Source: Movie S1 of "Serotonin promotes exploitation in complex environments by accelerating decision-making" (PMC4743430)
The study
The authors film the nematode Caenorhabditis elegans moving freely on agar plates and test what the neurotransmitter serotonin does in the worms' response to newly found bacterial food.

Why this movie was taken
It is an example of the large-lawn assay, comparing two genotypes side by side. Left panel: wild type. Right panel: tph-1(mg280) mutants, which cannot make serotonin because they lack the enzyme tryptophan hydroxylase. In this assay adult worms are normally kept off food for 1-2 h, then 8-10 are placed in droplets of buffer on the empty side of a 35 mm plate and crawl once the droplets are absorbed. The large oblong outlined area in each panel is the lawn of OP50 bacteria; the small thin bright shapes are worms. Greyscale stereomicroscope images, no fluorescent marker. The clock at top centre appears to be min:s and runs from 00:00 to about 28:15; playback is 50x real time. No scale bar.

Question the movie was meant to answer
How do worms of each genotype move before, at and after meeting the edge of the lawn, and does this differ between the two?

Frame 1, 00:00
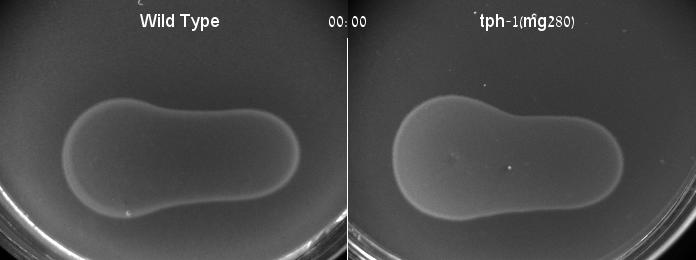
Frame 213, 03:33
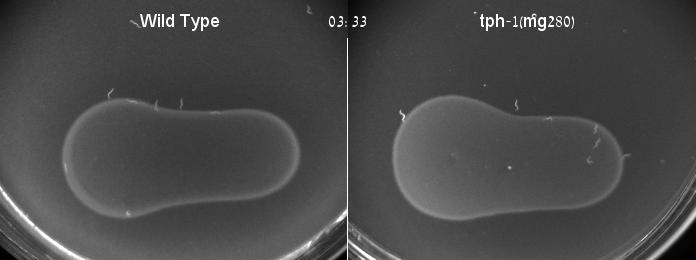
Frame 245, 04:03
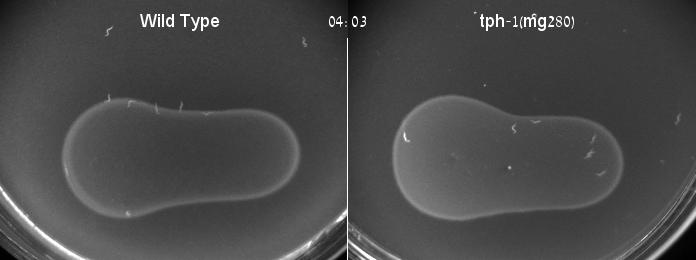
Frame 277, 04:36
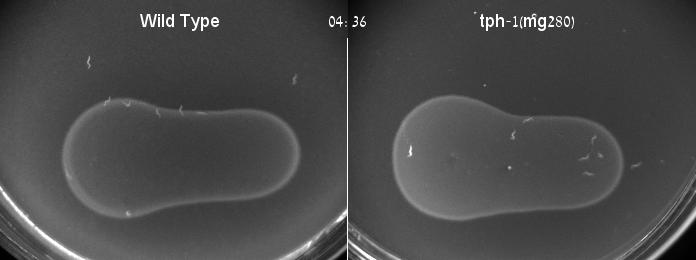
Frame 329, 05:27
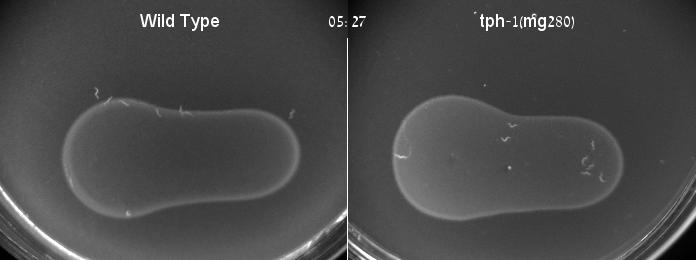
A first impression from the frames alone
Later wild-type arrivals seem to slow farther from the food. Seen: the first two arrivals keep their pace until contact (about 01:39-01:48), three later ones lose a sixth to a third of it over the last body lengths, and the last two are already slower about four body lengths out (04:03-05:27). Mutants, including the last one crossing near 04:45, do not slow this way. Inference: the signal may build with time or with occupants. Options include odour or a thin bacterial film sensed by head neurons, cues from worms already feeding, or search drive fading after transfer. The order effect is not explained by a fixed food boundary. Few worms make this tentative.

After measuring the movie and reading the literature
Late worms are slower everywhere, not only near food
On one plate, all eight normal worms slowed before touching the food and none of eight serotonin-less worms did, but later normal worms were slower overall and we found no sign that they began slowing farther from the food.

The test that would settle this claim, single worms released at set times with and without occupants, cannot be run on the movie: arrival time and number of worms already feeding rise together exactly.

Worms crossing bare agar were said to slow farther from the food if they arrived later. I tracked eight wild-type and eight tph-1 approaches and measured speed against nose distance from the lawn.

The first half stands. All 8 of 8 wild-type worms slowed before contact, to 0.51-0.79 of far-field speed, and 0 of 8 mutants fell below 0.90 (p=0.00016). The group difference survived other windows, though a wider near window let the groups overlap (p=0.0047).

The order effect was not found. The first arrival slowed as strongly as any, from 2.62 to 1.33 px/s. Relative slowing was unrelated to arrival (rho -0.01; slope -0.007 +/- 0.071 per minute), and so was onset distance (rho 0.00). The last two arrivals gave opposite answers, 4 and 36 px. Some measures lean towards the claim: the middle/far ratio (rho -0.56, p=0.15), the fitted interaction (CI includes zero), and the final worm's slowing 87 s before contact. With eight worms I cannot rule out a modest effect.

What later wild-type arrivals clearly share is lower speed far from food (rho -0.93; -0.84 without the last two). Two ordinary causes fit: slow worms arrive later (the sixth arrival was already slow at 30-60 s), and movement after handling may fade. I cannot divide these. Mutants lack the trend, but the genotype difference is not significant (p=0.20).

The source paper reports this slowing from this movie, shows it missing in tph-1 and ADF-silenced worms, and links it to ADF activity and intact cilia; ADF-specific tph-1 deletion, however, only weakened it. It also plots absolute slope against time since transfer in a far larger sample: no correlation after 150 s, and a weak opposite one with early arrivals included. A later foraging study confines slowing to within a body length of small patches.

Seen: pre-contact slowing in wild type only, and lower cruising speed in later wild-type arrivals, on one plate each. Untested: the cue, any occupant effect, and why later worms are slower. The other movies cannot test order; the short Movie S2 approach shows no clear pre-contact slowing.

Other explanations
Odour or signal building over time, about 8%. For: interaction estimate, middle/far leaning and the last worm's early slowing. Against: CI and p do not exclude zero; near/far and onset are flat; Fig S1D shows no strengthening.

Cues from worms already feeding, about 3%. Not separable from time. For: 1 of 8 WT paused roughly a body length out beside an occupant for about a minute. Against: it paused after its nose had reached the rim or neighbour (318 s) and had slowed little before (0.75, onset 4 px); the worm slowing from 36 px had no worm nearby.

Invisible bacterial film beyond the rim, about 3% for an order effect. It could help slow all WT, but a fixed film gives no order effect. Not tested.

Tracking or edge artefact, about 1% for the genotype difference: the same code gives flat mutant approaches and clear post-contact drops. Identity swaps are possible where WT tracks cross in the upper field, before the final approaches; these could affect far-field values.

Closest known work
Nearest: PMC4743430 (source, opened). Same assay and movie; reports the pre-contact slowing, its dependence on serotonin/ADF, and little or no dependence on time since transfer. Left as new: only an untested occupant effect and the cruising-speed trend on one plate.
PMC12422737 (opened, passages): velocity against distance from small patches; slowing only within a body length; one example early and one late encounter look alike. Different assay.
PMC13401234 (opened, passages): reproduces serotonin-dependent food-entry slowing; approach pace depends on feeding state; no arrival-order analysis.
PMC3818405 (opened, passages): directed movement off food, single worms; no approach slowing.

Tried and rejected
Onset distance (75% criterion) vs arrival: rho 0.00. Near/far vs arrival in six definitions: none significant. Middle/far vs arrival: rho -0.56, p=0.15, leaning to the claim but not significant. Last-50-s slope vs arrival: rho 0.55, p=0.16, earlier arrivals steeper. Time vs occupants: inseparable. Genotype difference in cruising-speed trend: p=0.20. Centroid-based contact put contact late for worms that stop with only the nose in; replaced by nose contact. A robustness run crashed on an empty window after two settings and was rerun with changed windows. No paper on speed decay after picking was opened.

